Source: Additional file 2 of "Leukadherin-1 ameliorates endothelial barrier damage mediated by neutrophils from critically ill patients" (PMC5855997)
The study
The authors isolate human neutrophils from healthy volunteers and from trauma or septic intensive-care patients, place them on monolayers of human umbilical vein endothelial cells (HUVEC), and test how leukadherin-1 (LA-1), a small-molecule activator of the neutrophil integrin CR3 (CD11b/CD18), affects the interaction between the two cell types.

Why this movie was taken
It is the LA-1 example in the cell-tracking experiments; a companion movie shows the DMSO vehicle control. HUVEC were grown on collagen-coated dishes and activated with TNF-α. Neutrophils stimulated with fMLP were filmed on top in the presence of 15 µM LA-1. The donor group for this movie is not stated. Single panel, ×20 bright-field, greyscale, with no fluorescent marker, printed clock or scale bar. The Methods give one image every 30 s for 20 min, which fits the 41 frames, but the caption says 30 min, so the total duration is uncertain.

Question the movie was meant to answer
How do stimulated neutrophils behave and move on an activated endothelial monolayer when LA-1 is present?

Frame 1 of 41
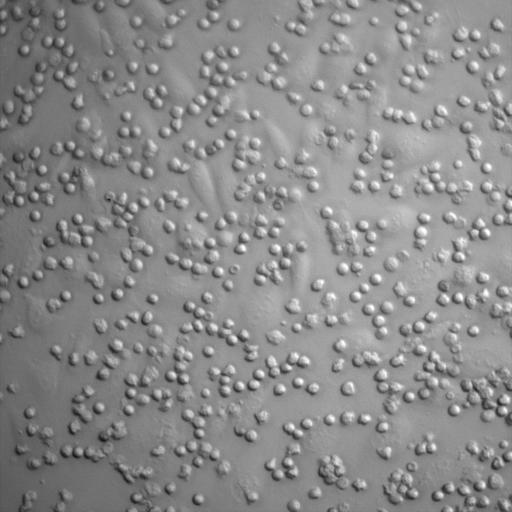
Human neutrophils have settled onto a sheet of umbilical vein endothelial cells, a reduced model of an inflamed vessel wall. TNF-α normally makes endothelium display E-selectin, ICAM-1 and VCAM-1, while fMLP, acting through formyl peptide receptors, drives neutrophils to polymerise actin, polarise and switch their β2 integrins to a binding state. LFA-1 and CR3 (CD11b/CD18) then hold ICAM-1, and the cell crawls by gripping at the front and releasing at the rear, often toward a junction where it can cross. Crawling needs that grip to turn over. LA-1 favours active CR3, so the experiment asks whether stronger adhesion holds neutrophils in place or still lets them travel and transmigrate.

At this moment, most neutrophils are still compact and round, standing well above the monolayer, as expected of cells that have landed but barely spread. A minority are already activated in shape, with knobbly, ruffled or slightly elongated outlines, and a few are flat and faint, either well spread or possibly beneath the endothelium. Many touch in chains and rosettes, which could reflect crowding or CR3-mediated neutrophil–neutrophil binding. The endothelial cells show only as faint, elongated swellings, so their junctions cannot be judged. One frame cannot tell firm adhesion from simple resting contact.

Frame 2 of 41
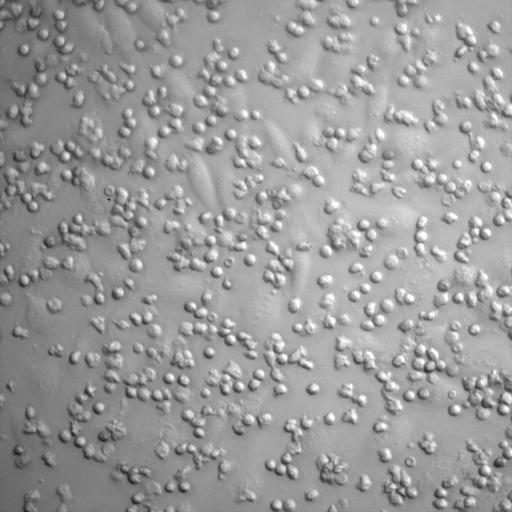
Many neutrophils have polarised and begun to move within a single interval, so at this point LA-1 is not locking the whole population in place. Numerous round cells are now knobbly, pear-shaped or elongated, and some sit about a cell diameter from their apparent earlier position, although crowding makes individual matches uncertain. fMLP receptor signalling probably drives this through Rac-dependent actin growth at the front and myosin contraction behind, with β2 integrins providing grip. Neighbours shift in different directions while the endothelial swellings stay put, which argues against bulk drift, though loosely attached cells could still be nudged.

The response is uneven: some round cells barely move, perhaps because they are less activated or held more firmly. Neutrophils also regroup. A loose double row has gathered into a compact cluster, and cells in one rosette have become petal-like around its centre. CR3-mediated cell–cell adhesion or local chemoattractant release could explain this. No crossing of the endothelium is clear yet.

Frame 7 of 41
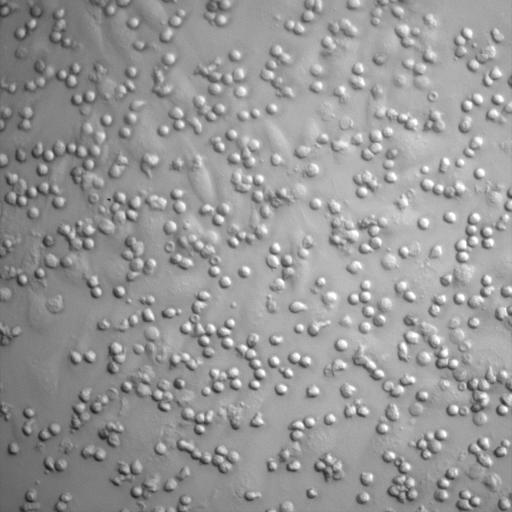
Many neutrophils have moved from an early shape-changing burst into a rounder, quieter state, while a minority stay polarised. The knobbly outlines of frame 2 are less common, and many round cells barely shift over the last couple of intervals, so the population is slowing unevenly. Formyl peptide receptors are known to desensitise within minutes, which could damp actin-driven ruffling. LA-1-stabilised CR3 might also slow the release of grip, but round cells have little contact area, so rounding alone does not show firm adhesion.

Some cells still deform: one near the centre of the monolayer has drawn out a narrow process, and a short chain of neighbours remains elongated. The packed cluster nearby has loosened into distinguishable cells, whereas rosettes elsewhere persist, so cell–cell contacts vary in stability. More flat, low-contrast cells are visible among the round ones. They may be spreading or beneath the endothelium, but I cannot follow a definite crossing.

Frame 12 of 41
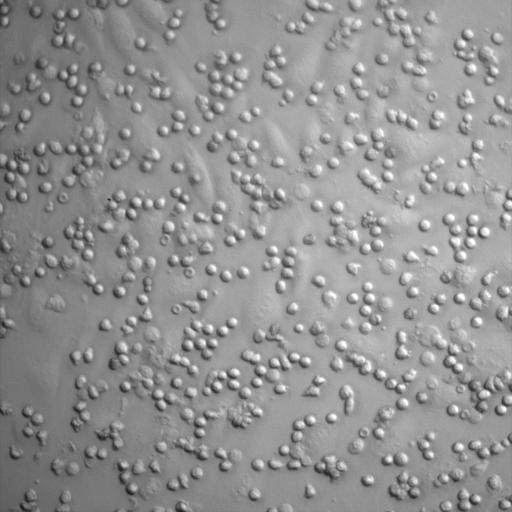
The neutrophil population has kept settling since frame 7, and now looks like two coexisting groups: a majority of round cells that hold their places, and polarised cells that keep crawling and swapping neighbours. Roughly three-quarters of the round cells now stay within a quarter of a cell diameter over one interval, against about half at the start, and the early slowing has begun to level off. Small groups in the lower half of the monolayer keep almost the same arrangement, while cells between them elongate and move on within single intervals, one stretching into a narrow body against a round neighbour. Desensitised formyl peptide receptors could quiet the population; LA-1-stabilised CR3 could hold the cells. The remaining crawlers show that neither acts uniformly.

Neutrophils also collect on a granular patch of the monolayer, reaching a tight rosette, while older rosettes nearby persist. LTB4 relay or dying-cell debris might attract them, with β2 integrins keeping them together.

Near the cell that earlier drew out a process, a flat, faint disc now lies against a rounder neighbour. This could be spreading or passage under the endothelium; bright-field alone cannot separate them.

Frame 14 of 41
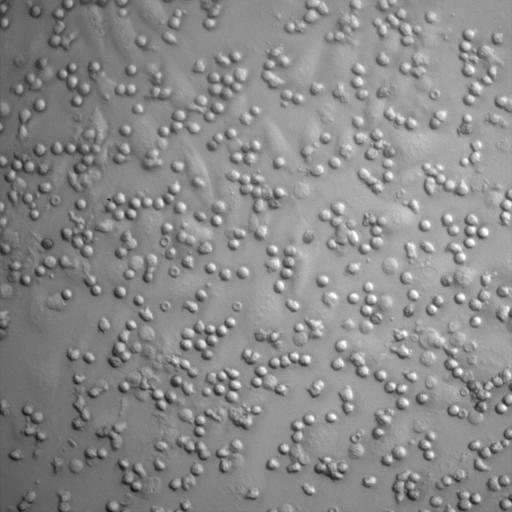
Neutrophils keep sorting into anchored and crawling cells, and the crawlers cycle quickly between extension and contraction. The narrow cell that lay stretched against a round neighbour at frame 12 rounded up within one interval, while that neighbour became pear-shaped and the two stayed in contact, so adhesions can still release or slide under probable RhoA–myosin contraction. Near the opposite edge of the monolayer, another neutrophil now trails a drawn-out tail, as might happen when active CR3 is slow to let go at the rear, though one such cell proves little.

Small ring-shaped cells, probably leftover erythrocytes, glide past round neutrophils that hold position. If weak flow carries them, it suggests those neutrophils are attached rather than merely resting, modestly favouring adhesion over inactivity.

Crawlers also join existing groups: two shape-changing cells have attached to the end of a stationary row, lengthening it. Elsewhere, cells gather above a persistent flat disc and ruffle together. I still see no definite crossing.

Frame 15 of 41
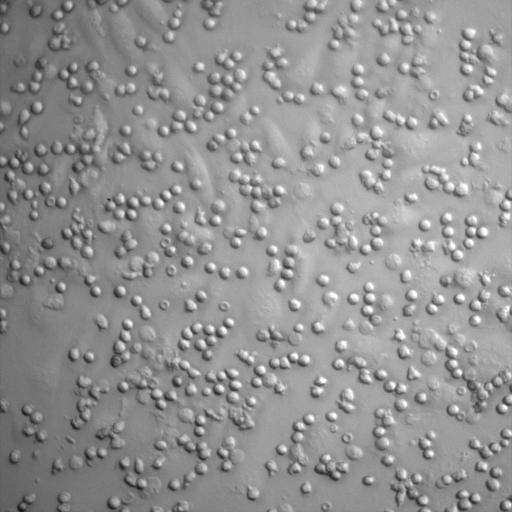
Neutrophil contacts are coming apart as well as forming, so LA-1 is not locking every cell–cell bond. The large rosette near the lower edge of the monolayer, a closed ring a frame ago, has opened within one interval; its members have spread out and one is drawn to a point. Such quick release suggests labile bonds, perhaps a few CR3 contacts pulled apart as the cells polarise.

The active cells also reshape without travelling far. Two separate elongated neutrophils become ragged and lobed and nearly touch, a pear-shaped cell turns triangular, and an elongated one rounds up. Several competing actin-rich fronts, alternating with myosin-driven contraction, would produce this. It could mean the cells are searching, or that grip limits net progress.

Meanwhile, short rows and columns of round cells keep their order while several erythrocyte-like rings drift the same way by unequal amounts. That modestly supports attachment under weak flow. I see no clear crossing.

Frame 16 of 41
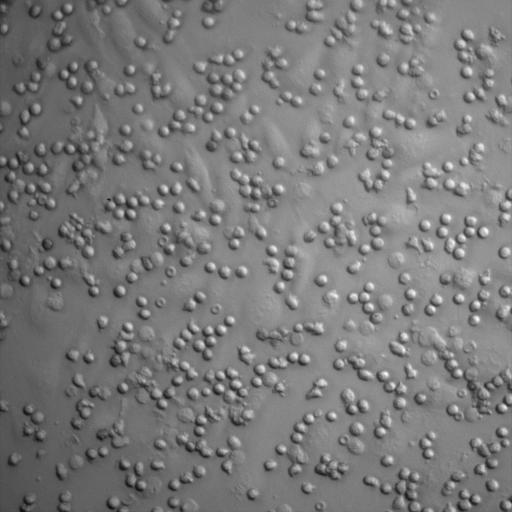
Neutrophils keep making and breaking contacts, and the dispersal I described at frame 15 was temporary: the opened rosette has largely regrouped, its pointed member is no longer evident, and rounder cells now pack into a rough double row. Another loose group has condensed into a tight, grid-like patch. Such reversibility fits labile β2-integrin bonds between cells, though crowding or a shared attractant such as LTB4 could also regather them.

Polarity also switches within this interval. A touching pair of compact cells has spread into angular, lobed shapes, and a pear-shaped neutrophil nearby is now a long body with a granular trailing end, probably an actin-rich front with a contracting uropod. Net travel remains small in these cells, so active fronts and limited displacement coexist. Slow turnover of CR3 grip could explain that, but so could lack of a chemoattractant gradient.

Many round cells still hold their rows while a few erythrocyte-like rings drift slightly. No crossing is clear.

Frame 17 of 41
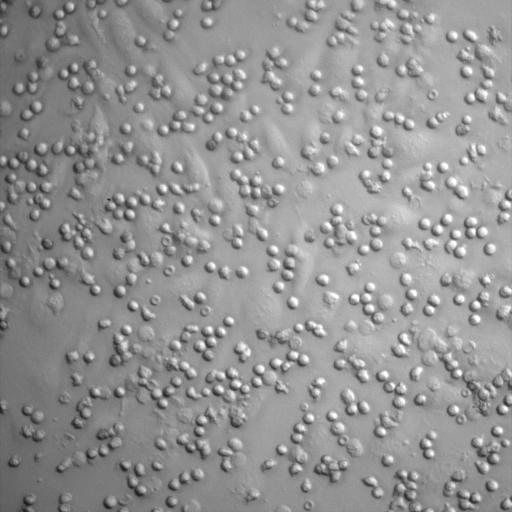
Polarised neutrophils keep reversing shape faster than they travel, and one now appears engaged with the monolayer in a new way. The pear-shaped cell that stood alone has become a smaller, compact body joined to a thin, faint, forked process. This might be a flat actin-rich front, a stretched uropod still held by integrins, or a part entering beneath the endothelium. It is the best candidate for crossing so far, but one frame cannot settle it.

Nearby, one of the angular pair has gathered into a round body with a narrow tail, suggesting contraction with some adhesion left behind. The grid-like patch from frame 16 has already loosened, again showing labile cell–cell contacts.

Many round cells hold their positions, yet one near the edge appears to have shifted by over a cell diameter without polarising, in the direction the erythrocyte-like rings drift. That cell was probably carried or rolled, so roundness here covers both anchored and weakly attached neutrophils.

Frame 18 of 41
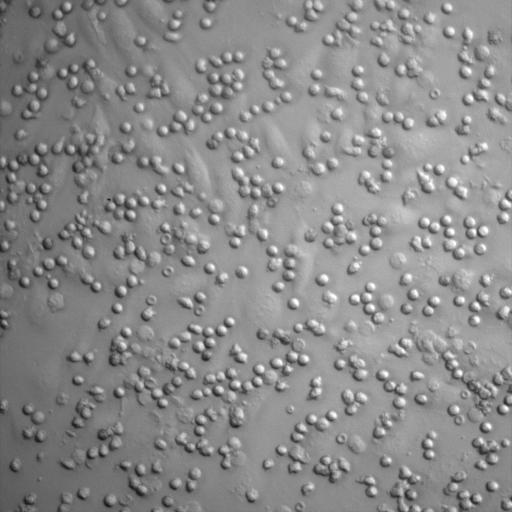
Neutrophils can withdraw extended processes and follow them within one interval, which weakens my best candidate for crossing. The forked process is gone, and that cell is again a single granular body above the monolayer, lying about where the process reached. The nearby tailed cell has likewise moved over its own process, so what I called a tail was more probably a leading extension or a front anchor. Actin growth, temporary integrin grip and myosin contraction would explain such a step, and would mean that CR3 contacts still turn over with LA-1 present. Its ragged neighbour has rounded up beside it.

Other cells reshape or pivot almost in place: one of a compact pair has stretched into a lobed body, and an oval neutrophil has swung its long axis around.

Chains are growing too. Separate groups now join into five-cell arcs as cells fill the gaps, consistent with β2-integrin bridging, though drift could also deliver them. Many anchored rows persist, and I see no clear crossing.

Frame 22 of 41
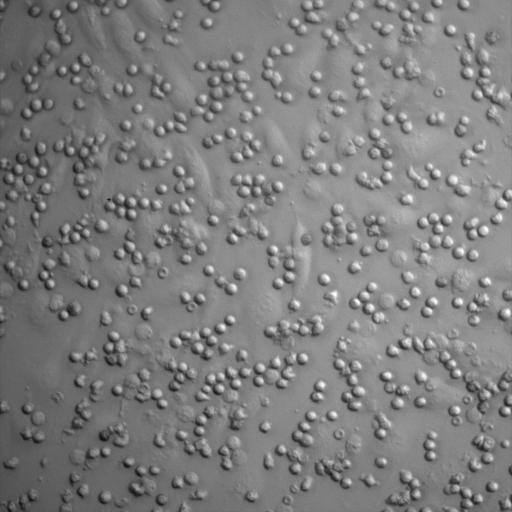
Activated neutrophils are gathering faster than they disperse here, and the gathering takes active crawling as well as passive contact. A lobed group near the mid-monolayer joins a neighbouring ragged group step by step, ending as one continuous band. Elsewhere, a pair stretches into finger-like bodies, rounds up, turns ragged again and then joins a diagonal row. CR3 bridges strengthened by LA-1 could hold the cells once they meet, with LTB4 relay possibly drawing them in. By contrast, one ragged cell becomes compact, elongates and turns triangular with little net travel, while nearby round rows hold.

The endothelium also changes: one spindle-shaped HUVEC progressively sharpens and tapers, with a thin thread from its tip. This could be contraction leaving a retraction fibre, perhaps from TNF-α or neutrophil contact, though a focus shift could exaggerate it. No gap or crossing is clear.

Erythrocyte-like rings now shift in differing directions, so I should weaken my earlier argument from one-way flow.

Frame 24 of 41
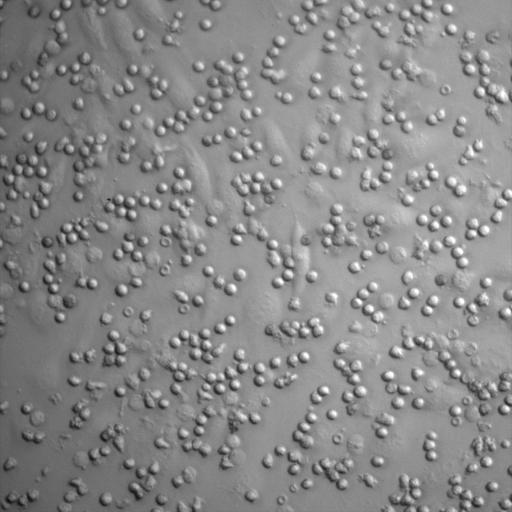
Neutrophils are contracting after contact in one group and separating in another, so I should not extend frame 22's "gathering faster than dispersing" to the whole population. The lobed band near mid-monolayer has resolved stepwise into a compact row of rounder cells. Once in contact, they may have lost leading-edge protrusions while β2 integrins kept them together. Below it, the long chain has opened, and a flat disc that round cells surrounded is no longer distinct. That cell could have detached, moved or thinned out; crossing is possible but unproven.

Individual states also switch. A round neutrophil at the tip of the spindle-shaped HUVEC turned knobbly, then ragged, without leaving, which shows that a round shape need not mean an unresponsive cell. Another stayed round yet moved about a cell diameter toward the same HUVEC, perhaps on a small hidden front or by passive rolling. The spindle itself has become slightly narrower and higher in relief since frame 22 while other endothelial swellings nearby have not, so this HUVEC is probably still contracting rather than merely coming into focus.

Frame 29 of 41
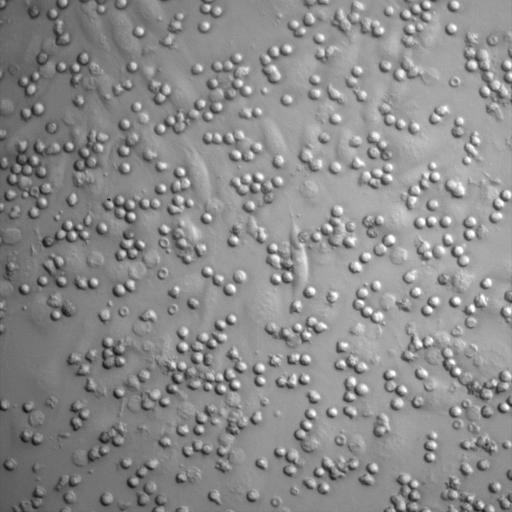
The neutrophils keep changing shape without going far, and the contracted row below the spindle-shaped HUVEC shows that rounding up after contact is reversible. Its cells turned ragged within one interval, put out a thin, lobed apron below the row, then partly gathered into a looser arc. Frame 24's suggestion that contact ends protrusion was therefore too strong. Probably Rac-driven fronts restart while β2-integrin contacts hold the group loosely together.

Nearby, the cell at the spindle's tip cycles from ragged to elongated to pear-like while staying put. Another beside a flat disc turns spiky and lingers. Active actin with little travel suits slow release of CR3 grip, but weak directional cues would look similar. A C-shaped group of round cells holds its order, yet a rosette becomes a straight row of three, so round cells are not uniformly anchored.

Neutrophils also pack along the spindle, whose body has gone on narrowing and standing up more sharply since frame 24, while neighbouring endothelial swellings barely change. That favours continued contraction of this one HUVEC over a focus shift. I see no clear crossing.

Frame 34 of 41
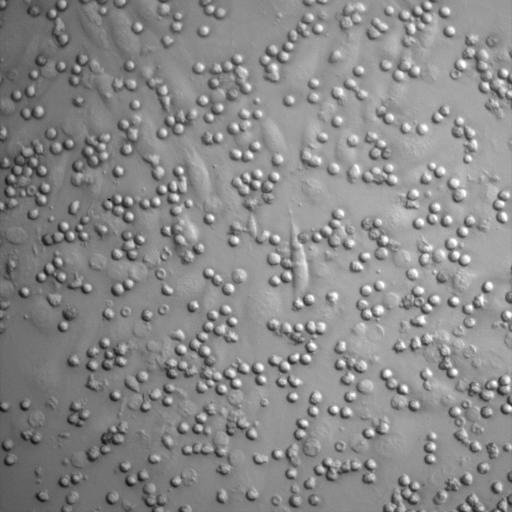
Neutrophils continue to assemble into groups, but no single shape change follows contact. A round pair edged about a cell diameter toward a ragged trio and joined it, and one of the new neighbours is now ragged. By contrast, a knobbly group near a large flat area condensed, then resolved into a row of rounder cells. Another ragged neutrophil stayed in place while rounder cells collected around it, perhaps by LTB4 or by chance. LA-1-activated CR3 probably helps hold contacts that form, yet the C-shaped group I called stable has rearranged into smaller clusters.

At least two round neutrophils lose height and broaden exactly where they sit, turning into pale discs over a few intervals; one is already flat and the other partly so. Flat discs can therefore arise from round cells without crawling. Spreading or cell death fits better than crossing, and flattening is an early step of NETosis in other work (PMC10418979), but nothing here reports death.

Next to the spindle-shaped HUVEC, a pale, broad body has drawn into a second slender spindle with thin side threads, perhaps another contracting endothelial process or a stretched neutrophil. The first spindle has changed little, and no crossing is clear.

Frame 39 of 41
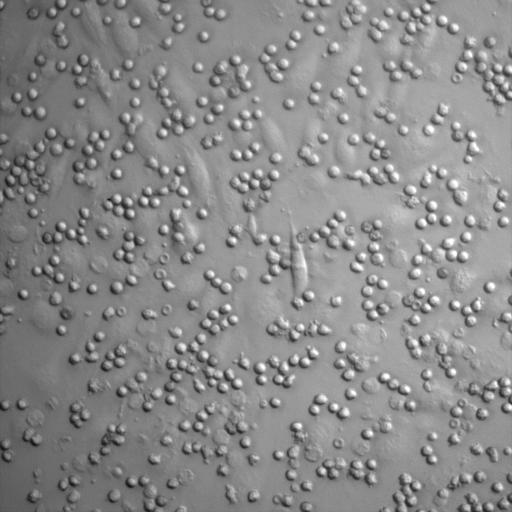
A few neutrophils in the group to one side below the spindle-shaped HUVEC have lost height and spread into a flat, granular patch with a ragged margin. It formed over two or three intervals, as one cell turned ragged and its round neighbour went pale and flat beside it, and it has then lasted, unlike the fleeting protrusions seen earlier. Actin-driven spreading on CR3 or LFA-1 contacts or cell damage could produce this; early passage beneath the endothelium could look alike, and no cell is seen completing a crossing. Elsewhere, the round neutrophil that was partly flattened at frame 34 has finished becoming a pale disc without moving.

Most round cells hold their places, but some cells still cycle. A ragged neutrophil near the flat discs turns angular, elongated, pear-like and finally nearly round with little net travel, while a neighbour stretches and recoils within two intervals, so grip still turns over with LA-1 present.

Contacts remain exchangeable. The row below the spindle separates from the chain I described as linked to it, and a column splits, its upper cells joining a nearby pair in an arc while one lower cell becomes ragged. Stronger CR3 adhesion may limit travel, but evidently does not fix partners. The spindle's body stands out a little more sharply than at frame 34.

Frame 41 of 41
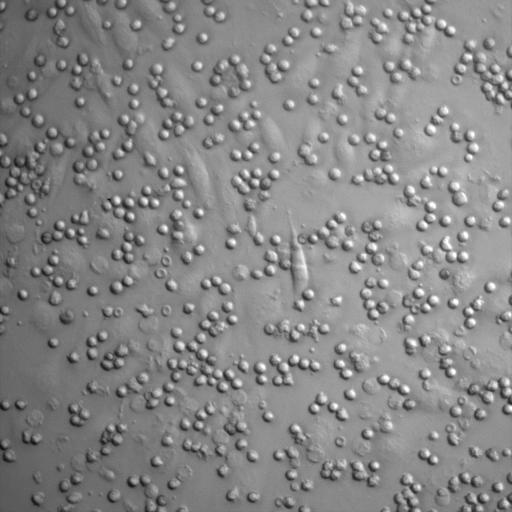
At the end of the movie, most neutrophils have settled into round cells that hold their places, about 85% of them staying within a quarter of a cell diameter over one interval, while a minority still cycle through shapes with little net travel. Below the flat discs, a ragged cell turns pear-shaped and then round almost in place, and a stretched cell at the end of a row recoils to a compact body within one interval. Elsewhere a round cell becomes elongated and lobed. This suggests continued Rac-driven extension and myosin contraction, with grip that still releases. Below the spindle-shaped HUVEC, a chain with a ragged end straightens, then bends into an arc of rounder cells. To one side, a compact group opens towards a neighbouring trio.

The granular patch remains but has drawn together into a more compact, raised clump, so simple stable spreading no longer describes it; contraction or damage is possible. The spindle is unchanged.

Overall, these cells contact, reshape and regroup more than they migrate, and I never saw a definite crossing. LA-1-strengthened CR3 adhesion could explain the settling. The DMSO companion movie shows far fewer cells holding still, which fits, but it is one field with fewer cells and of unstated donor group.

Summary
Neutrophils crawl on inflamed endothelium by extending an actin-rich front, gripping ICAM-1 through the β2 integrins LFA-1 and CR3, contracting, and releasing the rear. fMLP drives this cycle and LA-1 favours active CR3. Times assume 30 s per frame; multiply by 1.5 if the movie lasts 30 min.

Most neutrophils begin round, and many polarise within 0.5 min (frame 2). The population then settles: about half of the round cells hold their place over one interval at first, over 70% by 3 min (frame 7), about three-quarters from 4 to 10 min, and about 85% at 20 min (frame 41). A crawling minority persists throughout. From 7 to 8.5 min (frames 15–18), rosettes open and regroup while processes extend and retract, so adhesions still release. From 10.5 to 16.5 min (frames 22–34), groups join, split and reshape with little net travel, one HUVEC sharpens into a spindle, and some round neutrophils flatten into pale discs in place. By 19 min (frame 39) others have formed a granular patch, which draws into a clump by frame 41.

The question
With LA-1 present, stimulated neutrophils first burst into activity, then mostly settle as round cells that hold position, while a minority reshape, pivot and exchange neighbours. In the DMSO companion movie both the settling and the stillness are missing: only about a third of round cells hold their place over one interval, from beginning to end, and most cells stay irregular and moving. Increased adhesion with less travel agrees with earlier work in which LA-1 raised leukocyte adhesion and reduced transmigration (PMC4291902). LA-1 does not lock every cell: some crawl, processes retract rapidly (frame 18), and round cells can drift or turn ragged (frames 17 and 24), so roundness is not proof of firm adhesion. I saw no definite crossing; the frame 17 candidate retracted by frame 18.

The movies answer the question for motion: neutrophils travel and reshape less with LA-1 than in DMSO. They are one field each, with more cells in the LA-1 field and no stated donor group, so crowding or donor could contribute, and transmigration cannot be scored without a junction marker.

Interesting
1. One HUVEC narrows into a sharp spindle with a trailing thread (from about frame 16, fastest to frame 29, slightly further by 39), and a second small spindle forms beside it (frames 28–34). The first may be contracting and losing neighbours, through TNF-α or neutrophil contact. Other endothelial swellings barely sharpen meanwhile, so I am confident of the shape change but unsure of the cause. VE-cadherin and actin imaging, with and without neutrophils or a ROCK inhibitor, would test this.

2. Pale, flat discs become more numerous, and at least two form from round neutrophils that broaden in place over a few minutes (frames 30–38). Because those cells did not crawl first, spreading or death seems likelier than crossing; flattening is an early step of NETosis elsewhere (PMC10418979). Pale discs also occur in DMSO, so they are not specific to LA-1. Confidence is high for these two conversions and low for identity. Confocal stacks with labelled neutrophils, VE-cadherin and a death dye would separate these.

3. Neutrophil clusters assemble and dissolve within single intervals (frames 15–17). Labile CR3 bridges or LTB4 relay could explain this, as could crowding or drift. I am confident of the reversibility but not the mechanism. CD11b blockade, LTB4-receptor inhibition and lower cell density would distinguish them.

